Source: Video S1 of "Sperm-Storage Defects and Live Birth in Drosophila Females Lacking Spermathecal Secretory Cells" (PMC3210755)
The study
Female Drosophila melanogaster store sperm in a long tubular seminal receptacle and a pair of spermathecae. The authors genetically kill the secretory cells lining the spermathecal caps, before or after mating, and ask what these cells do in female reproduction.

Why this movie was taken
It is the control for a comparison with a female whose secretory cells were ablated. It shows the seminal receptacle of a control female (secretory cells not ablated) 5 days after mating. The male carried protamine-GFP, so sperm heads are green; the grey image shows the tissue. The exact genotype is not given for this video; controls elsewhere are sisters carrying UAS-hid Ala5 without the GAL4 driver. The tract was dissected into Grace's medium at room temperature and filmed by spinning-disk confocal with a 10x objective, in a single focal plane, at 10 frames per second (160 frames in the file). Single panel; no clock or scale bar visible.

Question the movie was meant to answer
How are the stored sperm arranged in the seminal receptacle of a control female, and how, if at all, do they move?

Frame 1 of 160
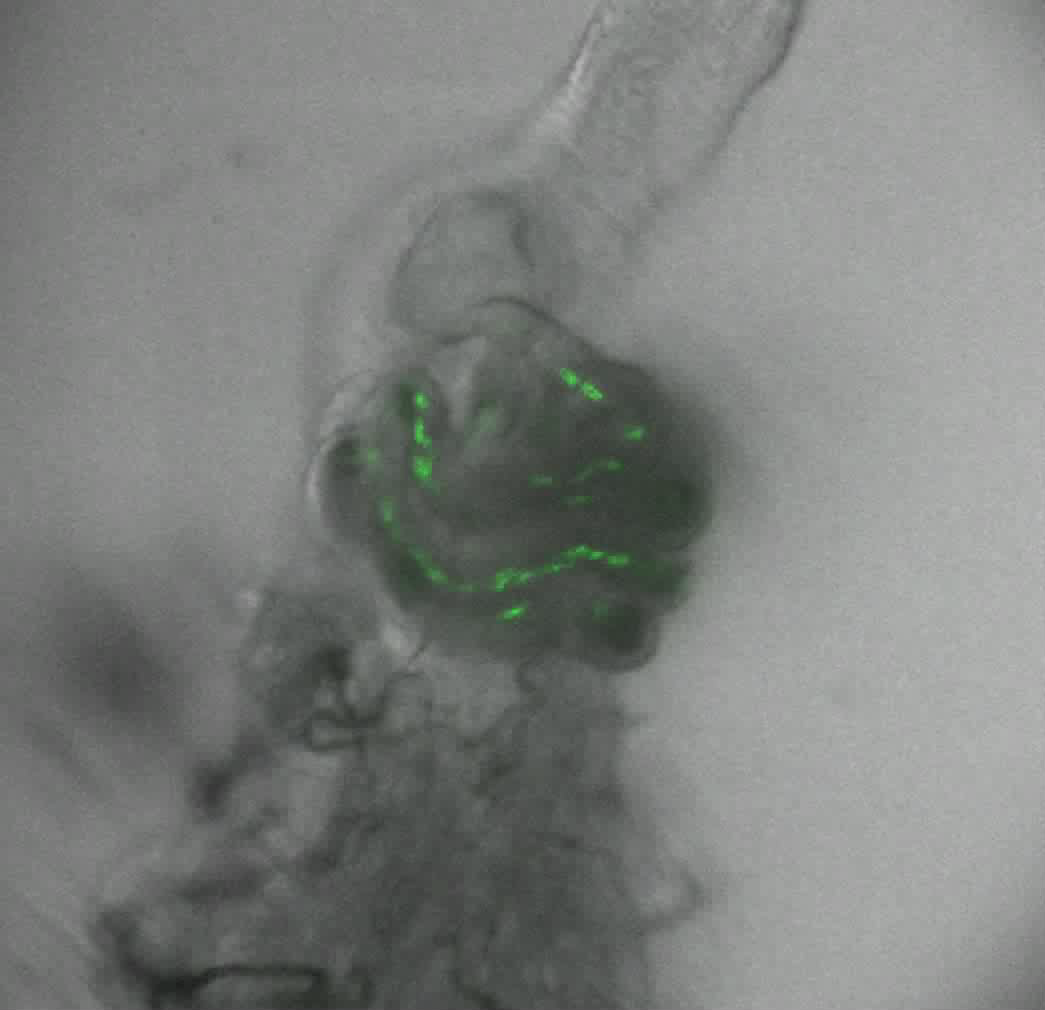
The seminal receptacle, a long, thin, blind-ended tube opening from the anterior uterus, is the main sperm store of the Drosophila female. It lies here as a compact coil, with what are probably the common oviduct on one side and the uterus on the other. In other work, stored sperm, each nearly 2 mm long and almost all tail, keep beating inside this tube and leave a few at a time to fertilize passing eggs. Protamine-GFP packs the paternal DNA and so marks only the heads; the tails are there but unlabelled.

The spermathecal secretory cells sit in separate organs, so any effect on these sperm would probably have to travel, perhaps as secreted products. This control, with those cells intact, sets the baseline for that test.

Five days after mating, this female still holds sperm. Their heads lie in narrow files that follow the tube's curves, the longest sweeping around the uterine side of the coil, with slender heads mostly pointing along the lumen, as expected if the narrow tube keeps the long cells parallel. The gaps between files may be loops outside the focal plane, so this is not a full count. Whether the sperm are moving cannot be judged from one frame.

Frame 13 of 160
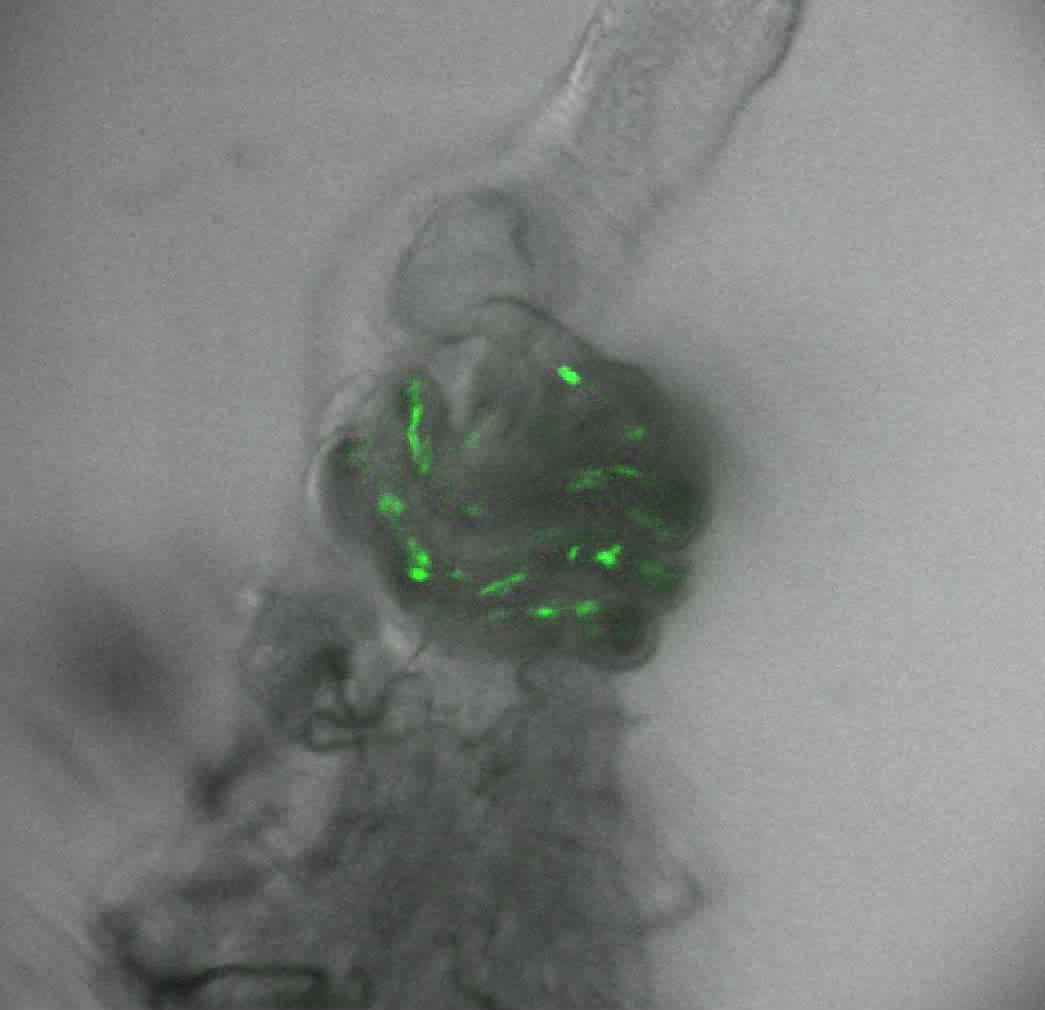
The stored sperm are alive and motile: within about a second their heads shift and regroup along the lumen. The long file on the uterine side breaks into separate clusters, one gathering at the bend. In the loop nearest the uterus, more heads enter view and run toward the opposite flank, then begin to turn back. In the inner limb, the uppermost head draws toward the oviduct side, then slides about two head lengths down to close up with its neighbours, so the movement looks back-and-forth rather than one-way.

Dynein-driven beating of the unlabelled tails probably moves these heads, with the narrow tube confining the motion to its axis. In other work, circular muscle surrounds the receptacle (PMC10847118), and its contraction could also move sperm. The tissue picture appears to be one still image behind the live heads, so it cannot show whether the wall contracts; the differing changes between loops argue only against one strong squeeze. Not every head joins in: one near the outer edge barely moves, and a pair on the oviduct side only draws together into one compact spot. Heads crossing the focal plane may add to the apparent regrouping, and no net transport is evident yet.

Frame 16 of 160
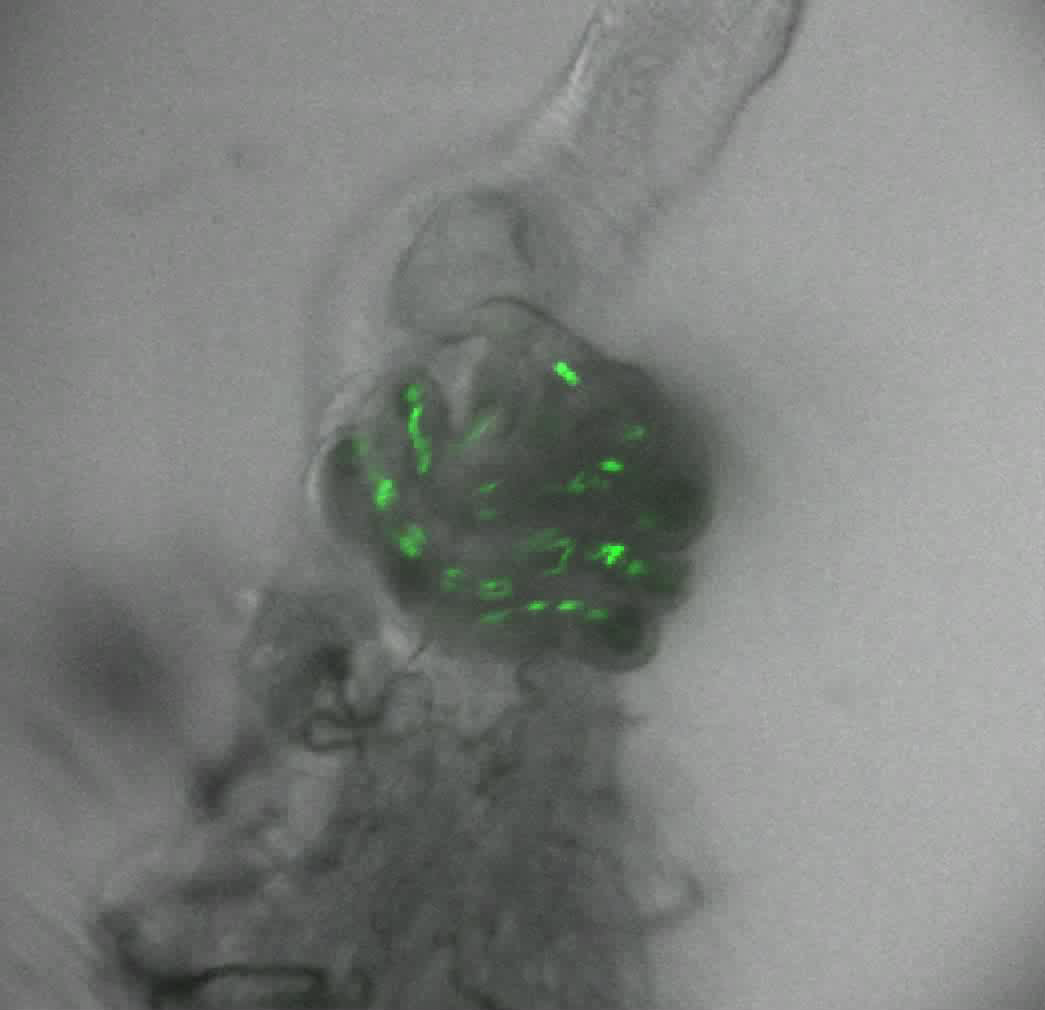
Sperm in the outer loops now move together along the tube, while those in other loops hold their place. Over 0.3 s, the two clusters in the outer limb slide steadily away from the bend toward the oviduct side. The lower one, which had gathered at the bend, moves about one head length. Heads in the loop nearest the uterus shift toward that bend over the same frames, so both drifts run the same way around the coil.

Neighbours moving together suggests that tightly packed tails beat in concert or drag one another through shared fluid. Nearly stationary heads in the inner limb and near the lower-loop flank argue against a general muscle squeeze, though a local one cannot be excluded. Some heads also spread apart or form a hooked group, probably as flexing tails rearrange them. This is directed local movement, but 0.3 s is too short to show lasting transport.

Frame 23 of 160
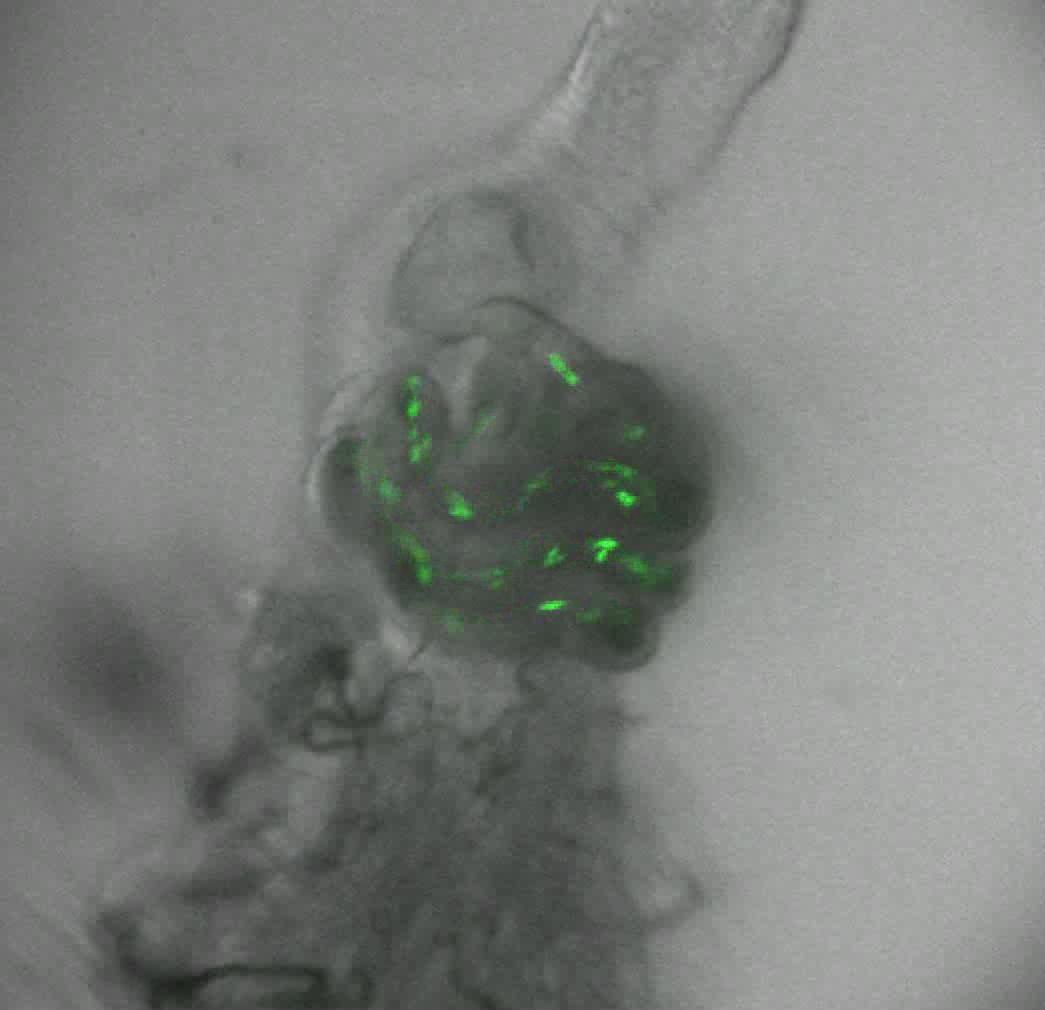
The stored sperm now stream through more of the receptacle, and neighbouring limbs carry heads in opposite directions. In the inner limb, which had been quiet, the file stretches and its lower heads round the turn into the middle loop, where heads ahead of them advance toward the opposite flank. By the end, a broken line of heads traces this curve. Meanwhile the outer-limb clusters keep moving toward the oviduct side for about 0.2 s, then thin out and stall, while heads from the lower loop gather at the bend.

Opposed movement in adjacent limbs could be one flow along a folded tube, if they join out of focus, or independent groups of sperm beating in different directions. Several heads, including the compact pair on the oviduct side, barely move beside these streams, so tail beating remains likelier than a general muscle contraction. The inner limb's earlier stillness was only a pause, so it was weak evidence against muscle. The hooked group keeps changing shape without travelling far, perhaps jostled by neighbouring tails.

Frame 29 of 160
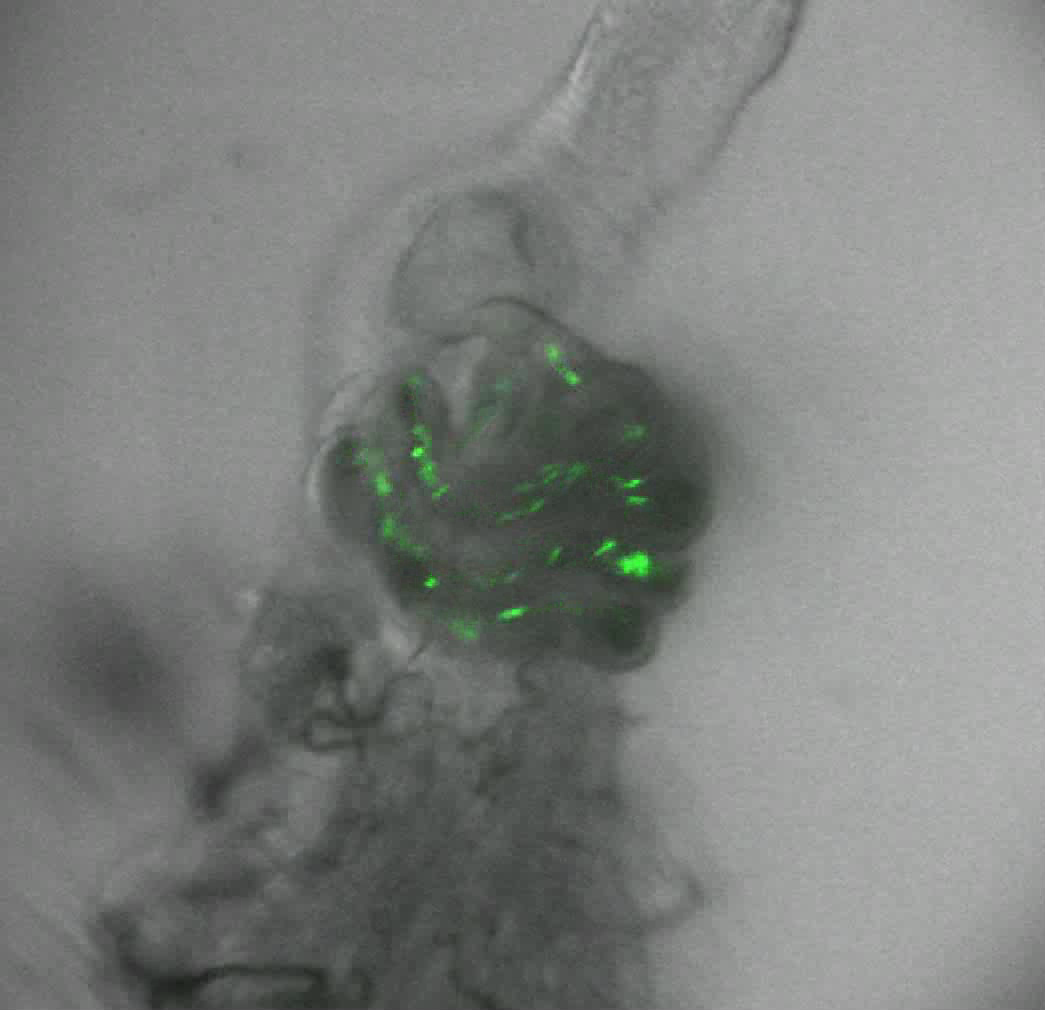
The stored sperm keep streaming the same way through the inner limb and the loop nearest the uterus, so the drift there is a sustained run of swimming. In the inner limb, the file slides further down toward the turn, while the group ahead moves two to three head lengths into the middle loop and spreads into slender heads lying along the lumen. A head in the loop nearest the uterus glides steadily toward the bend, covering about two head lengths in 0.6 s. The outer-limb heads brighten and regroup, but show no clear direction after their stall.

On the opposite flank of the lower loop, the hooked group opens out and heads collect in a compact patch; sperm may be arriving faster than they leave, or rising into focus. A head held at the bend and others in the lower loop barely move beside moving neighbours. This fits uneven propulsion by beating tails, some perhaps entangled, better than a general muscle squeeze.

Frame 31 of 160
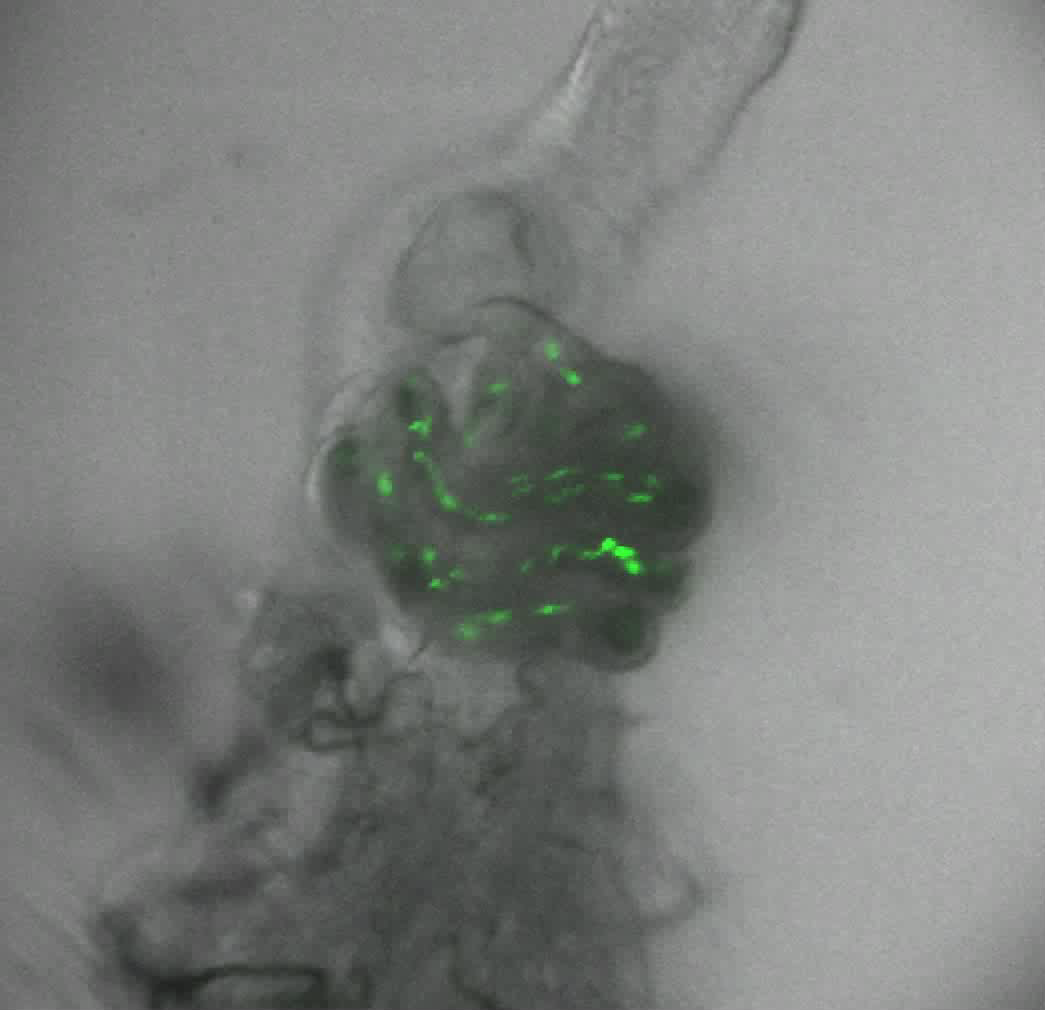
The sperm keep streaming in a thin file around the inner turn while packed groups elsewhere loosen. Over 0.2 s, the inner-limb file slides on and its leading heads trace an unbroken curve into the middle loop. Heads ahead of them spread further toward the opposite flank, so this run of swimming, now more than a second old, has not reversed.

On the lower loop's flank, the compact patch unpacks into a curved chain reaching back along the loop. Its heads were probably held together only briefly, then pulled apart as their tails beat out of step. In the loop nearest the uterus, one bright spot elongates and becomes two heads, apparently parting along the lumen. If so, neighbours can swim in opposite directions, which one bulk flow would not produce, though a second head may simply have entered focus.

The outer limb keeps an almost stationary cluster above a few heads near the bend. Its file looks broken between them, but the faint trail seen before may have been only image smear.

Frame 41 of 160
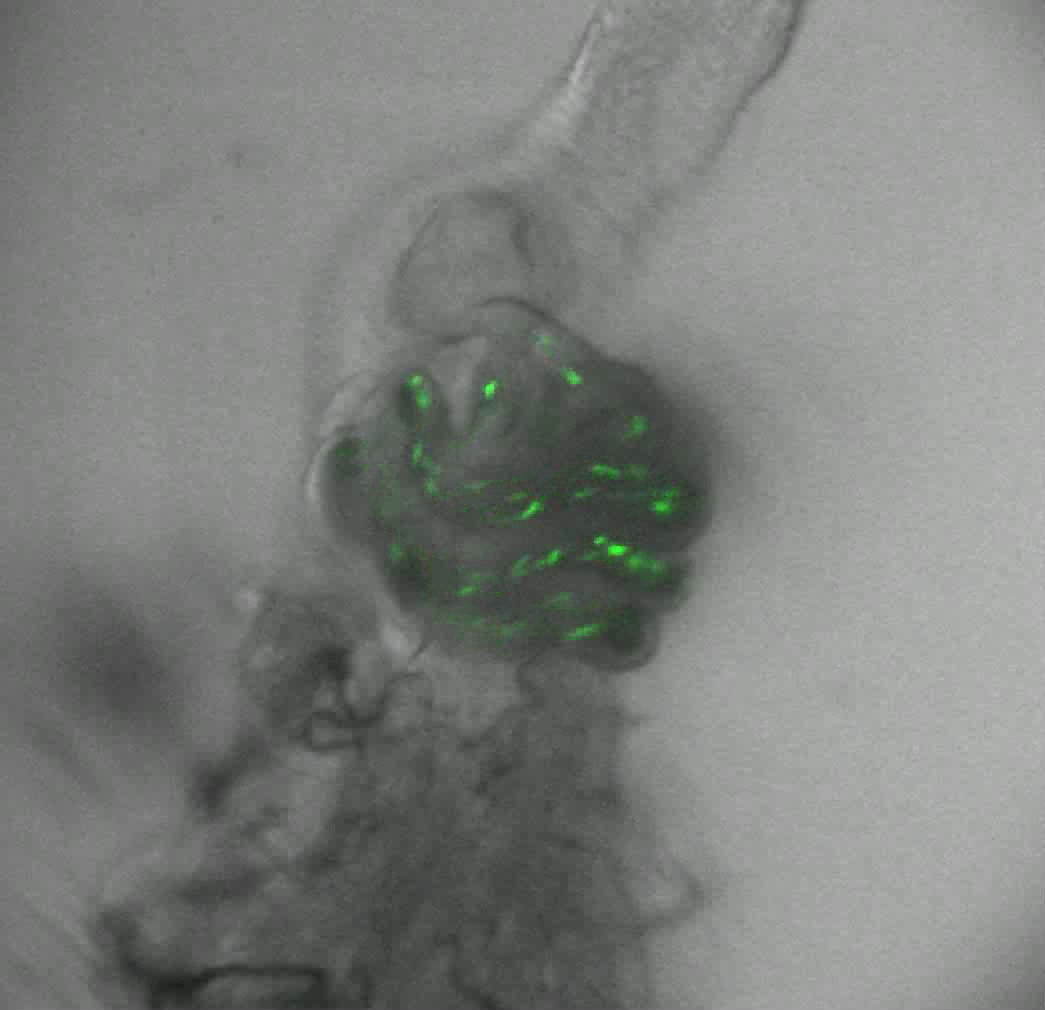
Sperm in the outer loops have reversed direction, and the inner stream begins to break up. Soon after the last note, the outer-limb heads start sliding back down toward the bend, and a stretched group then follows them from the oviduct side. Heads at the bend advance into the lower loop toward the opposite flank. Those nearest the uterus also drift away from their bend, so the patch of lumen moving together spans several limbs.

At the inner turn, a bright cluster divides: one head runs on into the middle loop, while another slips back about a head length and stalls. By the end, heads at the rear of the middle loop start drifting back toward the turn, although those ahead still move outward at the opposite flank.

In other work, sperm in this tract soon after mating nearly always swam tail-first (PMC3098850). A change in how closely packed tails beat could explain these reversals, though the unlabelled tails cannot show it. Neighbours parting within one loop weakens the idea of one bulk flow. Motion here looks more like shuttling than export.

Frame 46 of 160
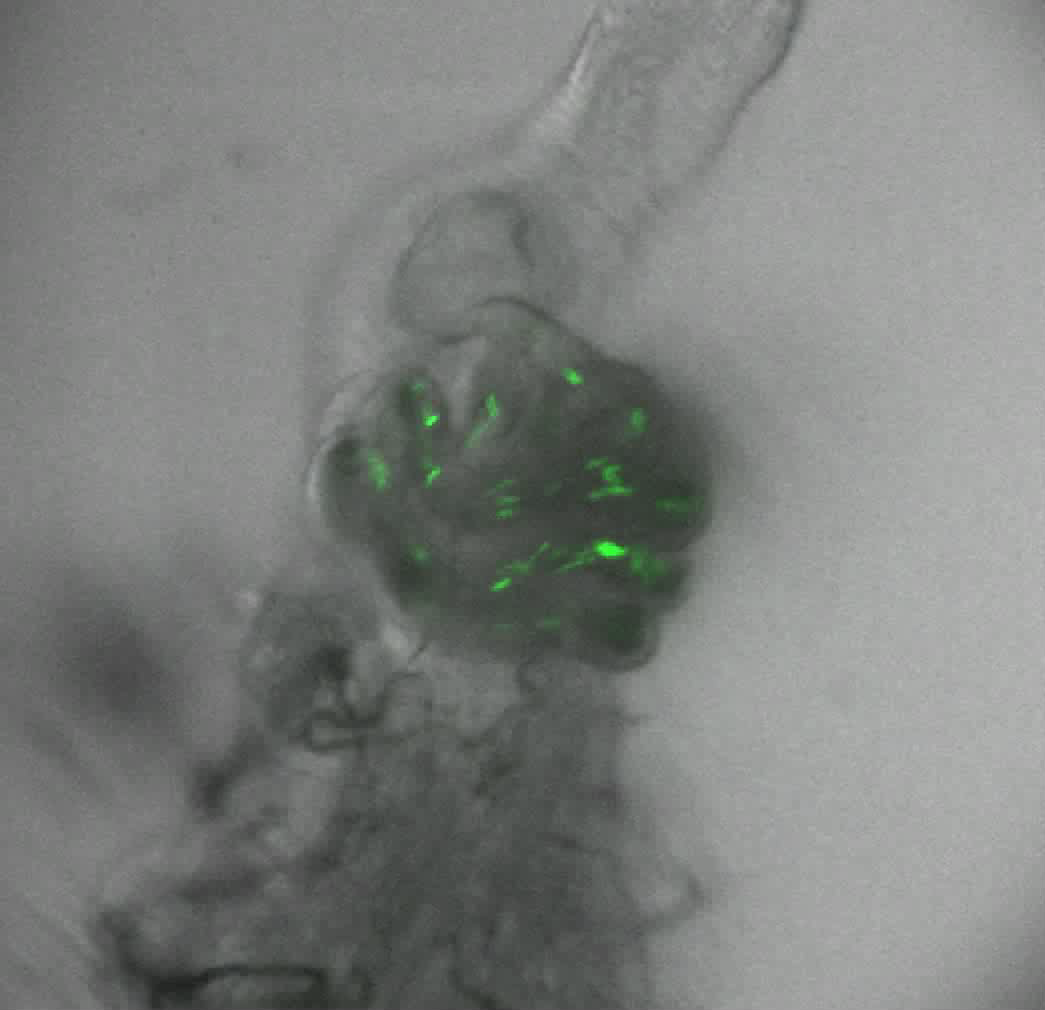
The inner stream now converges on its own turn while the outer loops keep running in their reversed direction. The inner-limb file slides down toward the turn for about 0.3 s, then its heads hold almost still. Ahead of it, rear middle-loop heads drift back toward the turn by a little over a head length and end side by side, three abreast. Those at the opposite flank bunch into a stepped stack. The lumen is therefore wide enough for several sperm abreast, and such stacking probably occurs when progress slows and beating tails shuffle heads sideways.

In the loop nearest the uterus, heads continue away from the bend and fade toward the flank, leaving it sparse, probably by moving out of focus rather than leaving storage. Lower-loop heads bunch into one bright group near the flank, and trailing heads follow. Outer-limb heads gather into a cluster. A compact spot on the oviduct side lengthens along its limb, so that long-quiet position is not permanently stuck. Sperm closing on one turn from both sides fit tails that beat in different directions better than one flow.

